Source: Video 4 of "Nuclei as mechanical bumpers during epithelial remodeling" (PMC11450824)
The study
The authors film the epithelium of living early Drosophila embryos during germband extension, when cells change neighbours and the tissue lengthens along the anterior-posterior axis. They ask how nuclei and cell remodelling affect each other, and disturb nuclei genetically or with drugs.

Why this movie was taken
It compares two embryos side by side. Left, labelled Control: wildtype control. Right, labelled kuk: embryo in which kugelkern (kuk), which encodes a lamin-like nuclear protein, is disrupted (by shRNA elsewhere in the paper). RFP:NLS marks nuclei (false-coloured green); Spider:GFP marks cell outlines (magenta). Spinning disk confocal; the view appears to be one optical plane within the cells, its depth not stated for this movie. Frames were taken every 15 s and are played at 20 per second; the printed clock runs from 00:00:00 to 00:32:00, apparently hours:minutes:seconds. How clock zero relates to the onset of extension is not stated. Scale bar 10 µm.

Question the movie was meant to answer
How do the shape and position of nuclei, and the cells around them, compare over time between control and kuk embryos?

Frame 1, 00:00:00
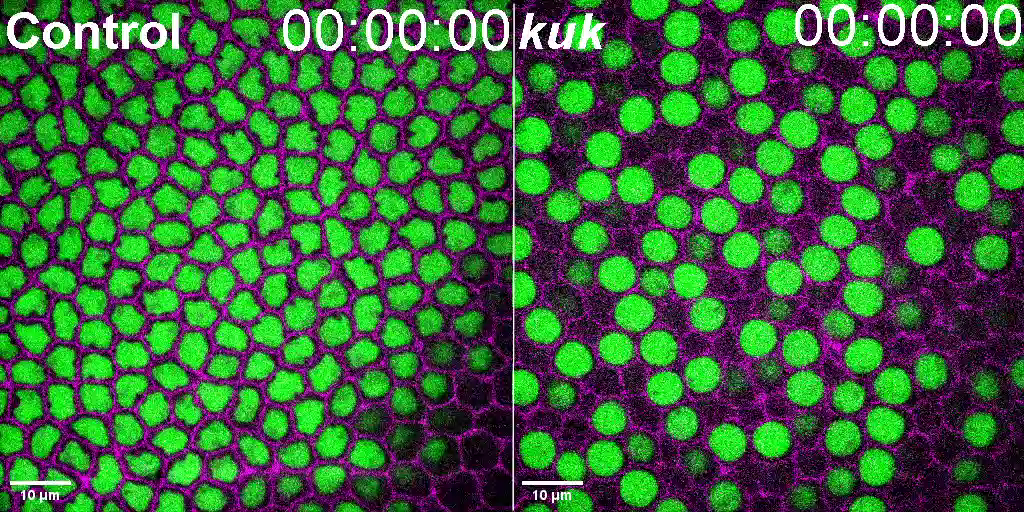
This is the early Drosophila epithelium, a single sheet of tall columnar cells, each holding one nucleus nearly as wide as the cell. During germband extension, polarised actomyosin shrinks some junctions and new ones grow, so cells swap neighbours and the tissue lengthens. A bulky nucleus could obstruct this unless it deforms or neighbouring nuclei sit at different depths. Kugelkern is a farnesylated inner nuclear membrane protein; other work shows it helps nuclei elongate and wrinkle during cellularisation, probably by adding envelope surface. Disrupting it tests how nuclear shape affects packing and remodelling.

Already at clock zero the two tissues differ. Control nuclei are lobed and notched, about 5 µm wide, and occupy this plane in almost every cell outside one corner, where curvature probably takes the plane off nuclear level. The kuk nuclei are smooth discs just over 6 µm across; the same study's reconstructions of other embryos show them as upright ovoids, shorter and wider than control nuclei. Many kuk cells show faint NLS or none, intermingled with full ones, so their nuclei are staggered in depth. Cell width follows: control cells are uniform, about 34 µm² in section, whereas kuk cells average the same but measure about 46 µm² around a full nucleus and 20 to 25 µm² without one. Each kuk nucleus probably holds its cell wide at its own level.

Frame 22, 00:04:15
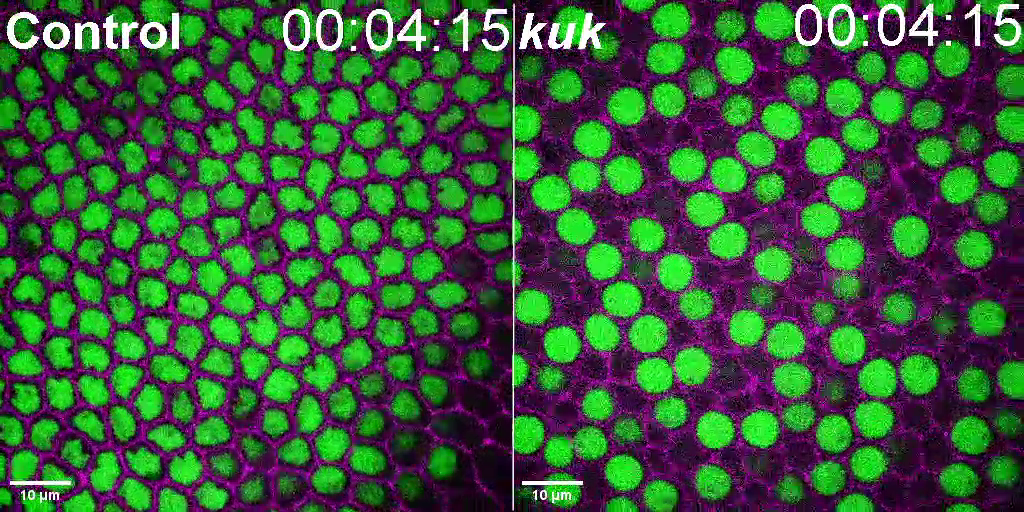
In the kuk tissue, nuclei change depth individually and in both directions, so the staggering is not a fixed arrangement. In the central region, several large nuclei shrink, dim and almost leave this plane within about four minutes, while adjacent nuclei keep their full width; toward the right margin, several faint profiles widen to nearly full size over the same time. A shrinking profile is what an upright ovoid gives as it slides out of the plane along the cell's apical-basal axis; the direction is not visible. Because most entries cluster at one side, a slight tilt or flow probably contributes, but exits among persistent full-sized nuclei need individual movement. Probably, wide round nuclei cannot all fit at one level, and cytoskeletal forces may move them. The nuclei still in plane stay round.

Control nuclei remain lobed and at this level in most cells, but scattered ones now look dimmer or smaller, with more cytoplasm between them and the Spider:GFP outlines. Control nuclei may therefore be starting to stagger mildly too. Both tissues keep a coherent sheet, and no neighbour exchange is seen yet.

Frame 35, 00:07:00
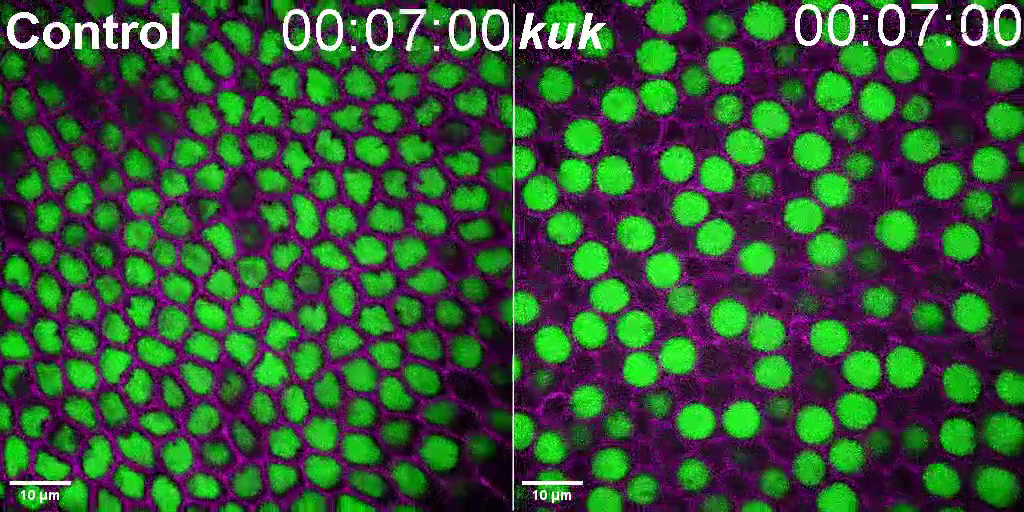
In kuk, depth sorting continues: nuclei already grazing the plane mostly keep leaving it, while most large ones stay. In the central region, several small profiles shrink and fade over nearly three minutes, and one disappears. A few others widen, and one nucleus faintly enters a nearby, previously empty cell, so a focus shift alone cannot explain these changes. The large nuclei remain circular and drift slightly together, largely keeping their neighbours.

The control sheet is stretching. Nuclei move apart by roughly 4% along one oblique axis and together by about 2% across it, and their oval profiles begin to align with that axis, though individual nuclei elongate only slightly. Deformable nuclei are probably starting to yield as their cells are pulled. Control also staggers more clearly: two neighbouring cells in mid-tissue have nearly lost their NLS signal while surrounding nuclei stay bright. Elsewhere, nuclei brighten at the formerly dim corner and fade at the opposite one, which suggests the sheet has tilted or moved relative to the plane.

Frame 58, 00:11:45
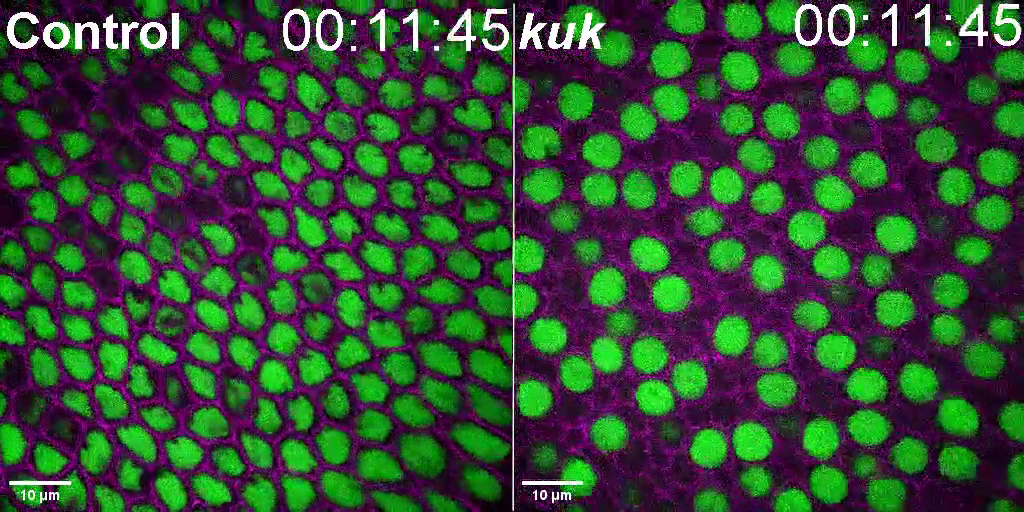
Control tissue, cells and nuclei are now stretching together. Nuclei separate by about 10% along one oblique axis and close up by about 3% across it, and across much of the tissue formerly blocky nuclei become oval along that same axis, their typical length-to-width ratio rising from about 1.3 to 1.4. Deformable nuclei therefore follow cell-shape change. In other embryos the invaginating mesoderm pulls the germband dorsoventrally around the onset of extension (PMC11081494), a likely cause here, although the body axes are not marked. Notches persist. The two nucleus-poor cells have become part of a larger patch toward the upper edge, where bright nuclei are mixed with faint or empty profiles. Staggering probably contributes, but nuclei also fill the opposite corner, so sheet tilt or movement continues.

In kuk, depth exchange clearly runs both ways. Several full-sized nuclei shrink and fade over nearly five minutes, including one tightly flanked by others, while about as many faint profiles elsewhere widen and brighten. Close neighbours remain full-sized, so a uniform focus shift cannot explain this. Most kuk nuclei stay round, but a few become slightly oval, so they are probably deformation-resistant rather than completely rigid.

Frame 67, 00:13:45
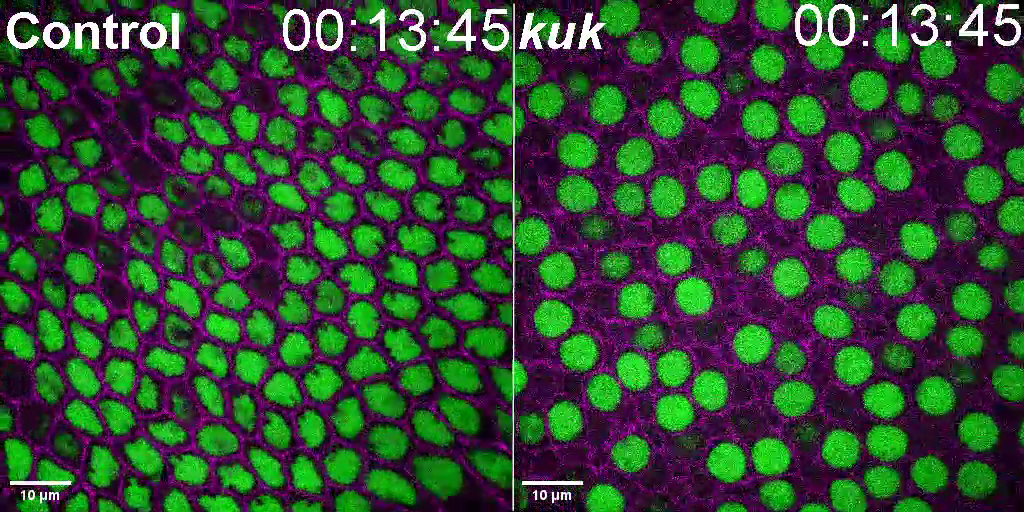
Both tissues keep adjusting nuclear packing. In kuk, neighbouring nuclei now change depth in opposite directions within two minutes: in one row, a nucleus shrinks and dims as the one beside it widens by about a fifth and becomes more oval. Nearby, another fades while a faint one grows. This fits round nuclei sliding past each other as local space changes, though what pushes them is not visible. One nucleus squeezed between two neighbours becomes a narrow oval, which supports resistance to deformation rather than rigidity. The kuk sheet has begun to extend: its nuclei separate by about 5 to 6% along one axis and close up by about 3% across it.

Control nuclei have stopped elongating. The tissue's stretch along the nuclei's shared axis has ended, and slight lengthening across it has begun; the ovals keep their shape and alignment, so the nuclei hold the deformation rather than springing back. In the nucleus-poor patch, more cells show clear Spider:GFP outlines without a nucleus. Several profiles nearby are NLS rims around dark centres, probably the plane grazing infolded nuclear ends.

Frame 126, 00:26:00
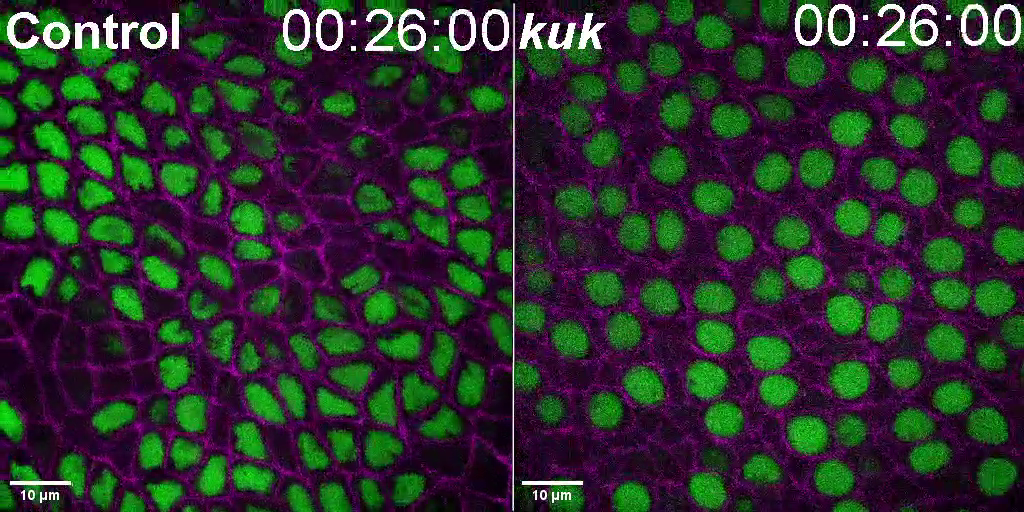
Neighbour exchange is now visible in control, and both sheets converge and extend. In control mid-tissue, the Spider:GFP junction between two cells shrinks to a point where four cells meet by about 17 minutes, and by 20 to 21 minutes the other two cells share a new junction; two further groups do the same later, and the separated cells move apart along the tissue's lengthening axis. The nuclei of these cells become angular or hollow but do not stop the exchange. Across the control field, nuclei take on irregular cell shapes, and the number at this level falls by roughly a third as empty cells spread, so nuclei both deform and disperse in depth. In other embryos, dispersal roughly halves apical nuclear density (PMC12697561). The contiguous empty group at the lower left could also reflect tilt or flow. Empty cells are angular with dark cytoplasm, which argues against mitotic rounding.

In kuk, nuclei mostly leave central tissue until about 19 minutes, then entry dominates: several faint profiles grow to nearly full size by 26 minutes. Some close pairs flatten slightly against each other, though most stay round. The general dimming of NLS is probably bleaching.

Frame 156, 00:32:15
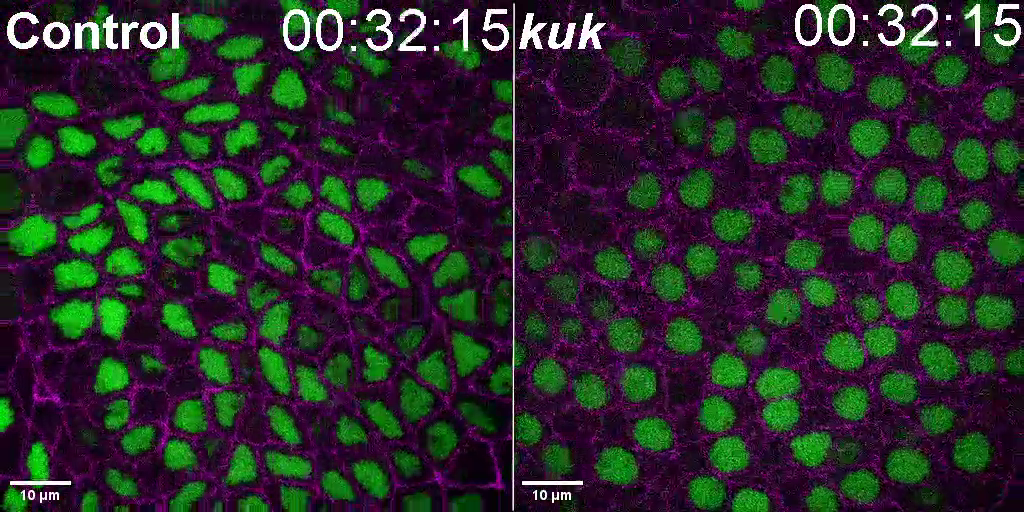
Probable mitotic entry now joins packing and cell-shape change. In a kuk cluster at the upper left, nuclei lose their crisp edges, NLS becomes faint and diffuse, and Spider:GFP outlines grow larger and rounder from about 27 minutes on. A few control cells at the left edge show similar late rounding. This fits envelope breakdown releasing NLS in a mitotic domain, common in embryos of this stage. No spindles or chromosomes are visible, so a depth change remains possible. The angular empty control cells still fit depth staggering.

Control nuclei near this edge reshape within minutes: blocky profiles narrow into ovals or tapered spindles, while others stay notched. Their axes vary locally with cell outlines, so deformable nuclei probably yield to each cell's own shape.

Away from the cluster, kuk nuclei remain mostly round. In mid-tissue one full-sized nucleus shrinks and dims while its neighbour widens, so reciprocal depth exchange continues and net entry into this plane no longer clearly dominates.

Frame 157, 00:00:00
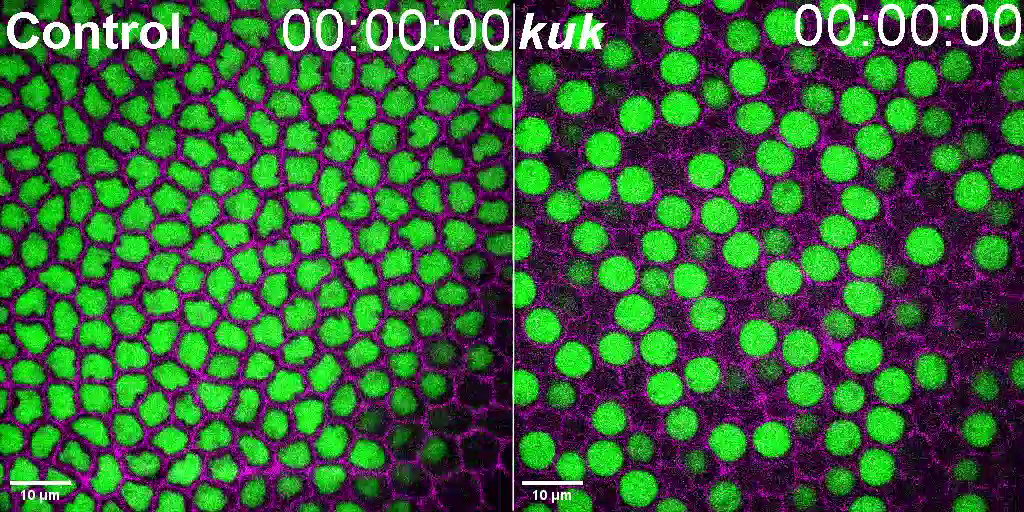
The tissue has not reversed: the clock is back at zero and the movie has returned to its starting state, so the jump gives a start-to-end comparison rather than a new event.

Control cells begin uniform in section, with a lobed nucleus at this level in nearly every cell apart from the corner noted before. They end with irregular outlines, narrow or angular nuclei and about half as many nuclei at this level. Their nuclei therefore both deform and probably spread in depth as the tissue remodels. The kuk nuclei are staggered and round from the start, in cells that are wide where they hold a nucleus and narrow where they do not; about half an hour later most remain near-circular and still about 6 µm across, although some are oval. Kuk disruption thus seems to bring staggering forward and limit shape change, rather than create staggering from nothing.

The kuk sheet's right side starts sparse and dim but ends well filled, so tilt or flow contributes to where nuclei appear in this plane.

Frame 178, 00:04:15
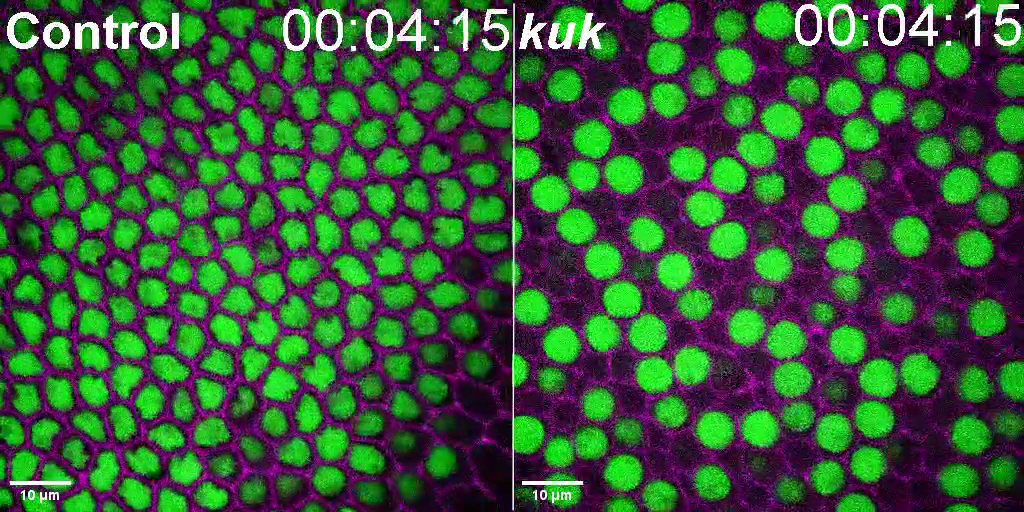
This is the opening interval replayed, so it refines the timing but adds no independent evidence. In mid-tissue, kuk nuclei leave this level on separate schedules. One starts shrinking and dimming about a minute in and is nearly gone by 3 to 4 minutes, while others begin later; at least two shrink only partway. The same study's reconstructions of other embryos show kuk nuclei as ovoids 10 to 12 µm tall, so profiles that collapse in two to four minutes imply roughly 0.7 to 1.6 µm per minute along the apical-basal axis. Control germband nuclei in other work reach about 1.3 µm per minute, driven by perinuclear microtubules (PMC12697561). That suggests sustained transport or a sustained push rather than jitter, although no cytoskeleton is labelled here.

Not every movement is lasting. Two faint kuk nuclei brighten modestly over the first minute or two, then fade again, so some nuclei move back and forth. A small focus shift may contribute.

Control nuclei remain lobed and mostly in plane, with only scattered dim cells.

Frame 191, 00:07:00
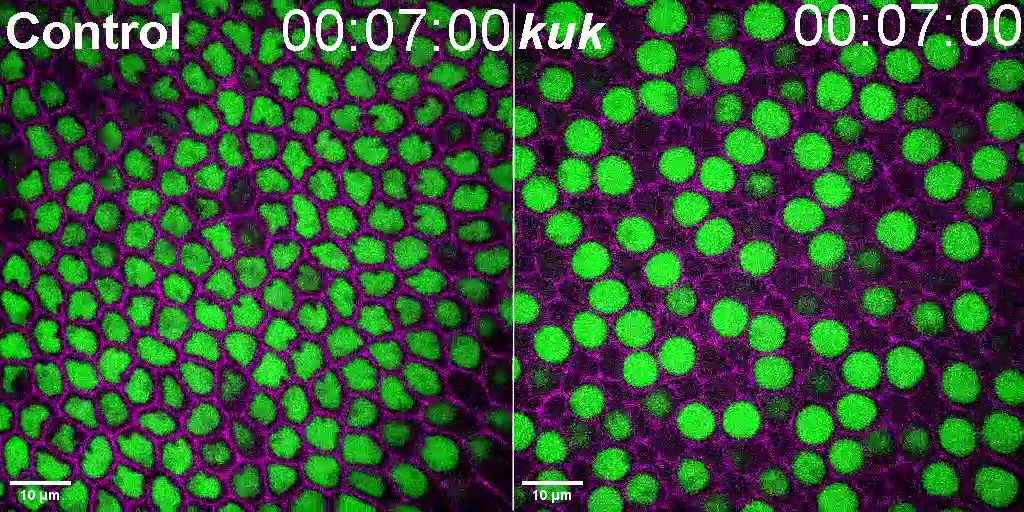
Some kuk nuclei move into this level as others leave, and the clearest exchange is between near neighbours. This is the same interval as before, so it adds detail but no independent evidence. In mid-tissue, one nucleus shrinks steadily and is almost gone by 7 minutes, while just beside it a barely visible NLS profile strengthens from about 5:45. Nearby, another faint nucleus widens and two more begin to appear, as several small profiles fade. Much of the entry lies on one side of the leaving nuclei, so slight tilt may contribute, but neighbouring full-sized discs barely change. Crowding probably lets one nucleus move in as another yields space, though no force is visible.

The two mid-tissue control nuclei fade mainly after about 5 minutes, while neighbours stay bright and become slightly more oval as the tissue stretches. Control nuclei thus probably adjust both shape and depth, whereas kuk nuclei mainly change depth.

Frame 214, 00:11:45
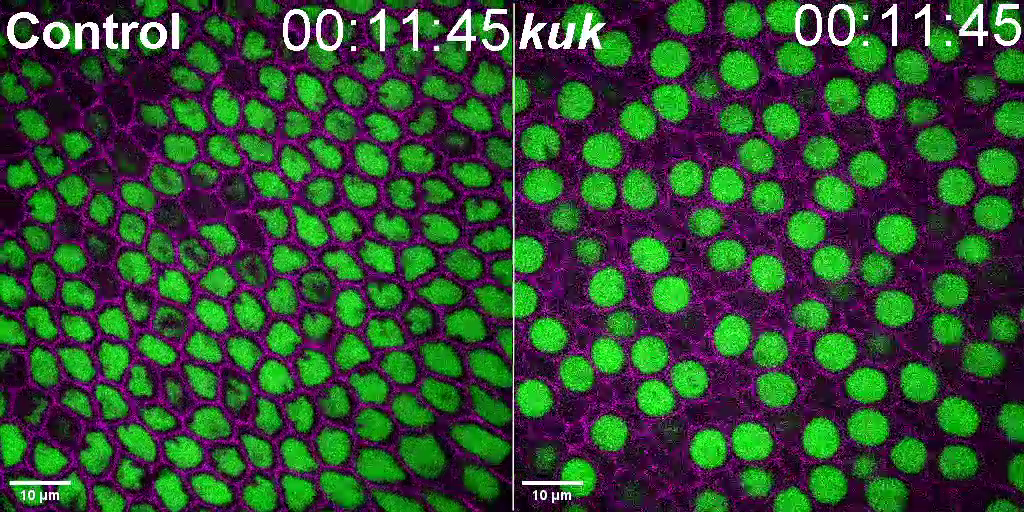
Kuk nuclei leave this level one after another, not in step. This replay refines the timing but adds no independent evidence. The tightly flanked nucleus I described as shrinking stays nearly full-sized until about 10 minutes, then loses over a third of its profile and dims within two minutes. An ovoid moving at constant speed would do this, because its cross-section changes little near its widest level and collapses near the pole, so no sudden push is needed. Of two nearby neighbours, one dims from about 8:45 and the other only after 10:00. Exits cluster on this side while several nuclei enter elsewhere, so tilt probably contributes, but staggered timing and persistent full-sized neighbours still favour individual movement.

Departing control nuclei look different: beside the growing nucleus-poor patch, several become rims around dark centres, from about 8:45, probably showing infolded ends. Mid-tissue nuclei gradually become oval; some of the large elongated ones at the lower right simply entered the plane, but nuclei visible throughout elongate elsewhere too, so the deformation is real.

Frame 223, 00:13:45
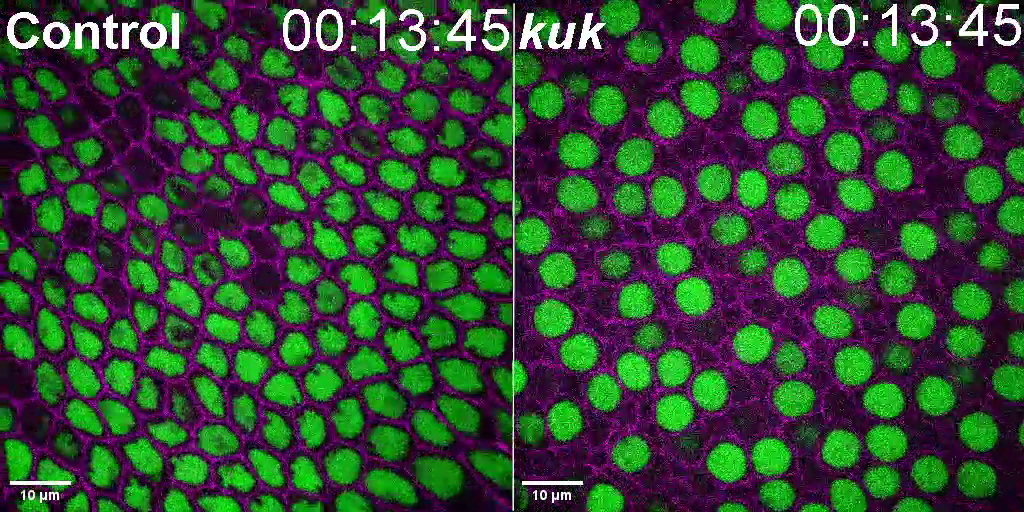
The kuk sheet is narrowing along one axis and lengthening along the other, which strengthens my earlier reading of tissue extension. As nuclei drift steadily together at about 2 µm per minute, those far apart across the field close up by roughly 3% in two minutes, while those far apart along the perpendicular axis separate by about 5%. Polarised neighbour exchange could produce this, but curvature or pulling from outside could too, and no kuk exchange can be followed.

Nuclear deformation fits that strain. In the row noted before, a flanked nucleus and another farther along become more oval across the closing axis, while a third gradually shrinks and dims. Convergence may therefore flatten some kuk nuclei slightly. The five-nucleus mid-tissue cluster stays together.

In control, a dim mid-tissue nucleus vanishes within about a minute beside bright neighbours, so staggering continues there.

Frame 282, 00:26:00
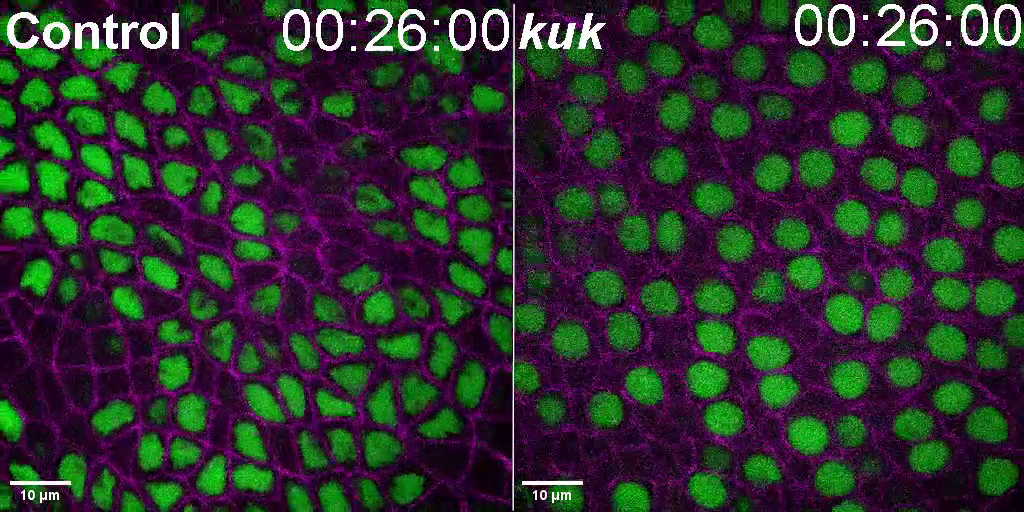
Kuk nuclei shuttle through this level reversibly, so part of the net entry I described after 20 minutes is re-entry. This replay refines the sequence without adding independent evidence. In mid-tissue, one nucleus, full-sized at first, dims and shrinks by about 17:45, then regains its width by 20:00, while a near neighbour widens beside it and another fades, only to return nearly full-sized by 24:00. A third, next to a persistently broad nucleus, almost vanishes at 17:45 and then partly recovers. Several share that dip, so a small shift in plane may contribute, but the opposite changes still require individual movement. Returning nuclei end up tightly stacked, some oval, suggesting that they share limited space by flattening slightly.

Control nuclei show more notched or C-shaped profiles around 20:00, then become mostly angular by 24:00 to 26:00 as Spider:GFP outlines grow irregular. Deformable envelopes probably refold as cells remodel, though changing depth could expose different folds. The contiguous empty group at the lower left develops mainly after 22 minutes.

